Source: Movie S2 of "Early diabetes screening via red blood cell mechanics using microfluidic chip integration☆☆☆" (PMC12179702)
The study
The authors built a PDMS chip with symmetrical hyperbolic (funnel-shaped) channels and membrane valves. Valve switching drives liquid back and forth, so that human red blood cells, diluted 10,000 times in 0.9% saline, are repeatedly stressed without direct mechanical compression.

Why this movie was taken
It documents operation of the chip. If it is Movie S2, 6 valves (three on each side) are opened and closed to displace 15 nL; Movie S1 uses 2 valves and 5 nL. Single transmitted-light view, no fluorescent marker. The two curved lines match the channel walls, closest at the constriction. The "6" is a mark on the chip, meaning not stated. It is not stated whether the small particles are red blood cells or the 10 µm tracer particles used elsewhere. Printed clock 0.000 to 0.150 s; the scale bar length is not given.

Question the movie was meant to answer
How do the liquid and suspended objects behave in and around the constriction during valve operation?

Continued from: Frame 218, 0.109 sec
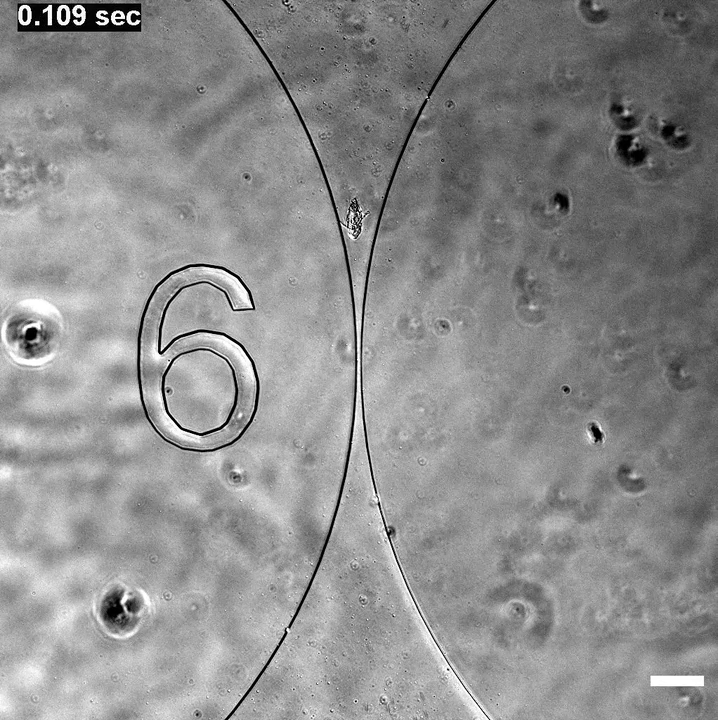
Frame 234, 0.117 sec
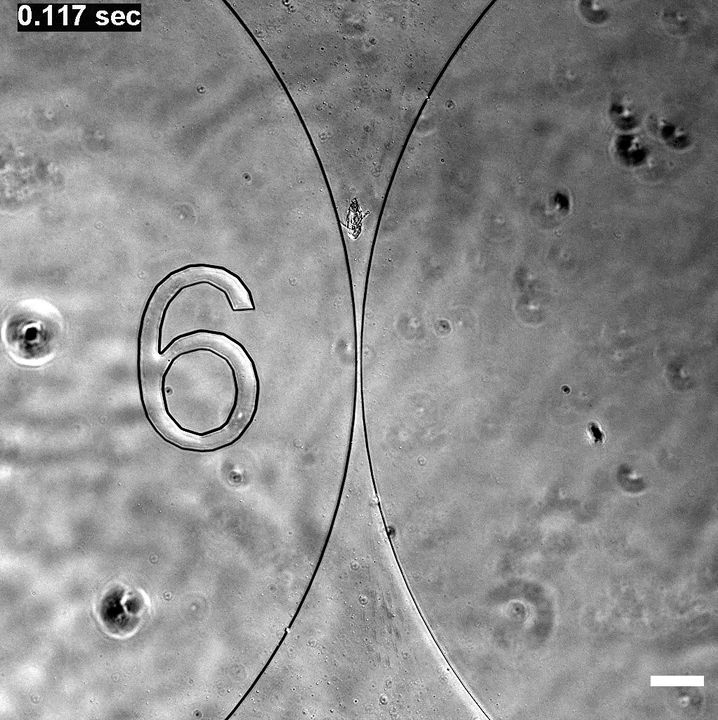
The new outward stroke now carries suspended objects back to the throat, and the leading ones have probably begun to cross. Scattered streaks enter the wide part of the opposite funnel from about 0.109 s and the compact main group by about 0.112–0.113 s. By 0.117 s the group has become longer, fainter streaks nearer the constriction, as expected when converging liquid speeds up the front before the rear. The first faint streaks appear beyond the granular body at about 0.116–0.117 s, on the same side of the midline. This is probably the same group on its third pass, about 103 ms after the same stage of its first, so the flow seems to repeat both its timing and its paths. Its members were out of view for some 20–30 ms, so identity is not certain.

If these are red cells, their spectrin-supported membranes are again being drawn lengthwise, about 50 ms after the last transit, although motion blur also lengthens the streaks. The strands stay splayed, consistent with continuing outward flow.

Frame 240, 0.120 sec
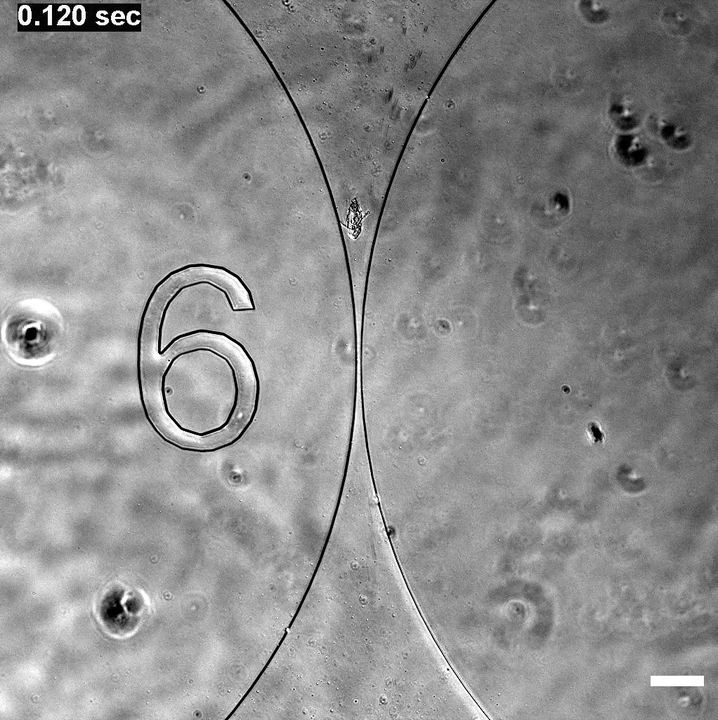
The suspended objects are streaming through the throat on their third pass and spreading into the granular body's funnel, but the crossing is not finished. Long, faint streaks still converge on the constriction from the opposite funnel at 0.119–0.120 s, while the first arrivals beyond the body become darker, separate objects farther out, on the same side of the midline as before. No object is resolved inside the throat. A comparable stage of the first pass came at about 0.017 s, so both timing and route repeat about every 103 ms, as expected if timed valves drive laminar flow.

If these are red cells, each pass imposes lengthwise stretch, then shortening in diverging flow, so their spectrin network is loaded twice per full cycle. The objects show no obvious change in behaviour from earlier passes, but blur hides any small change in shape or stiffness. The body's strands remain splayed, so the outward stroke continues.

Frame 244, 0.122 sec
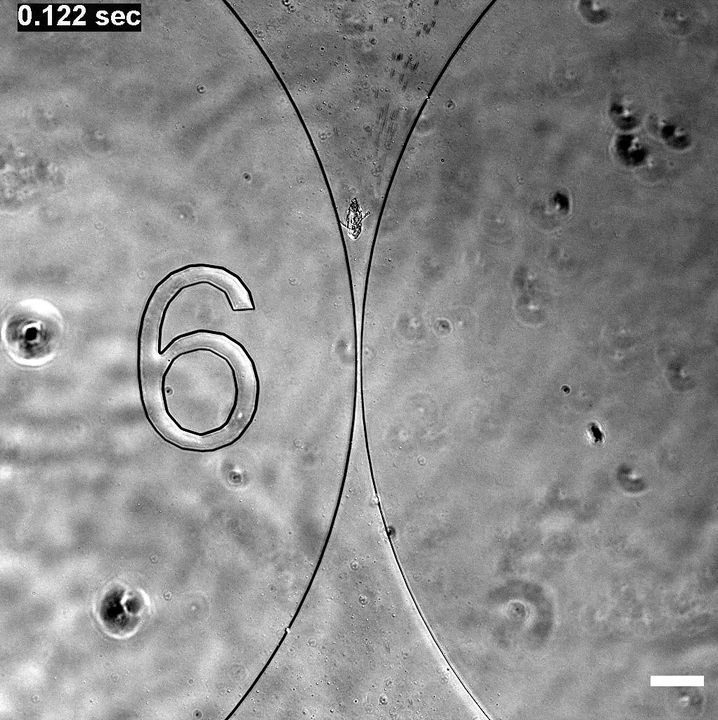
The outward stroke is still delivering suspended objects through the throat. As the first arrivals move out into the wide part of the granular body's funnel, a fresh set of long, faint, parallel streaks appears between that body and the nearby wall by 0.122 s. The group therefore crosses in a drawn-out file rather than all at once. The later objects probably started farther back or rode in slower layers near the floor or roof.

The new streaks are much longer than the short, dark objects ahead of them, which shows that liquid near the body is still fast and slows as the funnel widens. If these are red cells, the late ones are now being shortened lengthwise by this slowdown while the leaders are already past its strongest part, so cells in one group are loaded a few milliseconds apart. Motion blur hides their actual shapes. The body's strands stay splayed, consistent with continuing outward flow.

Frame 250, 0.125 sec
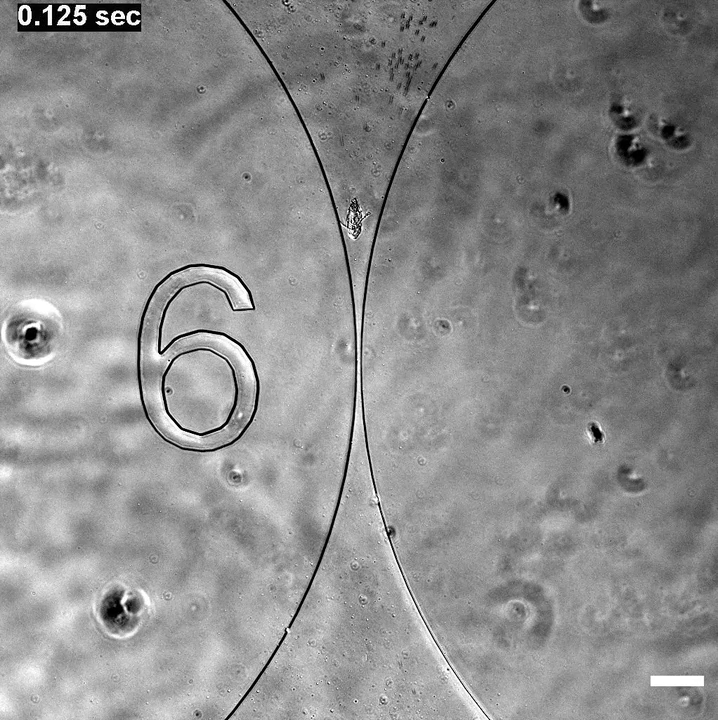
The late arrivals now clear the throat region and close up behind the leaders, so the third pass is nearly complete. Their long, faint streaks beside the granular body at 0.122 s move into the wide funnel and become short and dark by 0.124-0.125 s, as the widening channel slows the liquid. Only a few faint traces remain just beyond the body. The rear cleared this region at about 0.022-0.023 s on the first pass, so the whole passage, not just its start, repeats roughly every 100 ms.

The drawn-out file shortens along the channel and spreads sideways, showing the kind of strain that diverging liquid would impose on each red cell: lengthwise compression with widening. A cell's membrane tension and haemoglobin viscosity would limit how closely its shape follows. The objects still look slightly elongated along the flow, probably from blur. The splayed strands show no reversal.

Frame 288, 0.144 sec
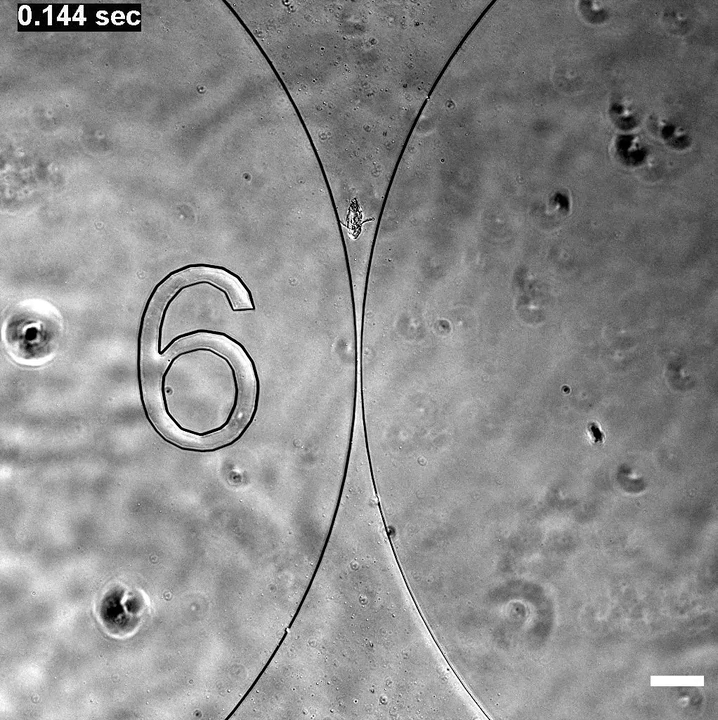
The outward stroke is weakening again, on the same course as the first, but liquid is still flowing. With channel width allowed for, suspended objects slow from about half the peak rate at 0.125 s to just under a fifth by 0.144 s. The granular body's side strands, swept back from the throat at 0.125 s, swing gradually outward as drag falls, and one is approaching straight across the channel by 0.144 s. The strands do not point into the throat, and nothing moves back toward it.

The main group drifts out through the wide funnel, becoming compact dots by 0.128 s, and has nearly all left the view by about 0.134 s. A few single objects follow: some emerge past the body and creep outward, and others in the opposite funnel still drift toward the throat. Similar late objects behaved this way about 103 ms earlier, so the slow end of the stroke also recurs.

If these are red cells, the main group now has another low-stress interval for spectrin-driven shape recovery, out of view, while the late ones cross in much gentler flow. The compact outlines after a third pass show no obvious lasting elongation, but they are too small here to reveal subtle membrane damage, and rigid beads would look alike.

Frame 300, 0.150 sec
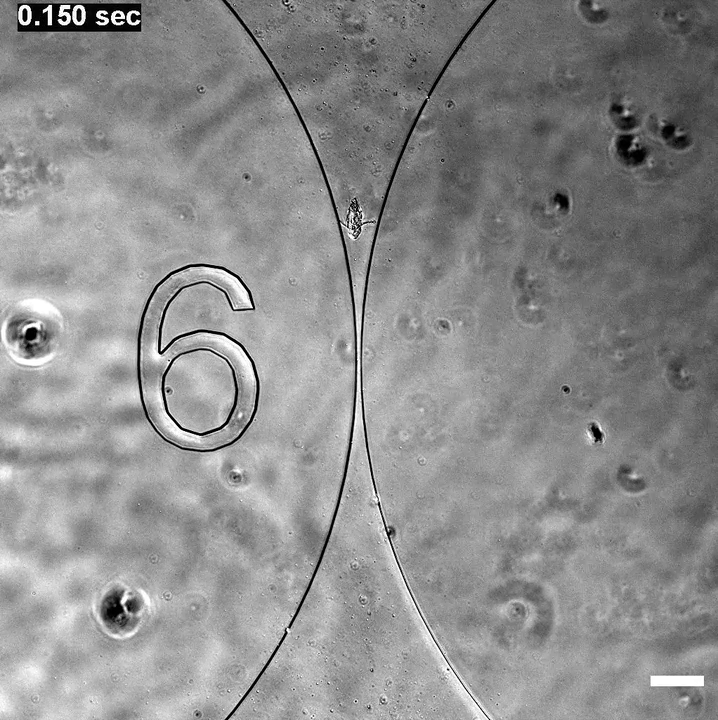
The liquid still flows outward as the movie ends, slowly and in decline; no pause or further reversal appears. Single suspended objects in the granular body's funnel creep away from the throat up to 0.150 s, while others in the opposite funnel creep toward it, at about one seventh of the peak rate once channel width is allowed for. The body's right-hand strand swings slightly closer to straight across the channel between 0.144 and 0.150 s, as expected as drag fades. If the roughly 103 ms cycle holds, the next turn would come about 5 ms after this recording.

Over one and a half cycles, the valves sent the main group through the constriction three times, along similar paths and without visible clogging, while the body stayed anchored. If the objects are red cells, the chip loads their membranes repeatedly through liquid forces, with about 50 ms between passes, and loads late-crossing cells in weaker flow. The movie supports repeatable flow, but blur and uncertain identity leave membrane stretch, recovery and fatigue unmeasured.

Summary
In this chip, valves drive a suspension, probably of red cells, back and forth through a throat between two funnels. Converging liquid should stretch a cell lengthwise, and diverging liquid should shorten and widen it; the cell's spectrin network and membrane would resist and later restore its shape. Flow turns at about 0.001, 0.052–0.053 and 0.104 s, so each half-stroke lasts about 50 ms and a cycle about 103 ms. After each turn, flow reaches near-full strength within about 3–4 ms, then declines smoothly, roughly halving every 12 ms, to about a tenth of its peak before the next abrupt turn. It never pauses for more than about a millisecond. Flexible strands on an anchored granular body act as a flow vane. A main group of small objects, probably the same one each time, crosses outward at about 0.013–0.022 s, returns at about 0.064–0.070 s, and crosses outward again at about 0.116–0.125 s. Each time it draws out into a file on approach, then regathers as the widening channel slows it. Single stragglers cross later, in much weaker flow. The movie ends with slow outward flow still running.

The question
The movie answers the question partly. Liquid reverses within a few milliseconds and repeats its timing, strength and paths. Suspended objects speed up toward the throat, cross without visible clogging and slow beyond it, mostly keeping to one side of the midline. The best evidence is 0.013–0.020 s (first pass), 0.064–0.072 s (return) and 0.116–0.125 s (third pass), slow objects in both funnels at 0.040–0.054 s (decline, then turn), and strand direction at 0.000, 0.020, 0.067 and 0.150 s. Many other particles stay put throughout, so they are probably adhered. No object is resolved inside the throat, and blur hides shape during fast flow. The movie therefore shows transport, but not cell identity, membrane stretch or recovery. The study's other movie, on the same chip, shows much shorter excursions and a cycle of about 12–13 ms; shorter excursions fit a smaller displaced volume, so this one is probably the 6-valve movie.

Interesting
1. Passes come about 50 ms apart, while red cells stretched lengthwise recover with a time constant of about 0.1 s (PMC8303182), and faster or slower recovery is reported under other conditions. Membrane strain might therefore carry over between passes. The timing is well supported; carry-over is speculative. Vary the interval between strokes and measure single-cell shape with shorter exposures, using rigid beads as controls.

2. The stroke is strong early and weak late, so loading depends on when a cell reaches the throat. Objects crossing in the first 20 ms meet several times the flow met by those crossing near 40 ms. The decline is measured here; its cause, perhaps elastic parts of the chip draining through the throat, is a guess. The main group also keeps to one side, where shear may be higher. Track cells by arrival time, lateral position and depth, and compare their deformation.

3. The granular body holds against both flow directions while its strands bend and probably recoil. It could be a cell or platelet clump with fibrin or membrane tethers, or simply debris. Anchoring is fairly certain; composition is unknown. Stain for glycophorin A, CD41 and fibrin, and check whether protein-coated channels prevent it.

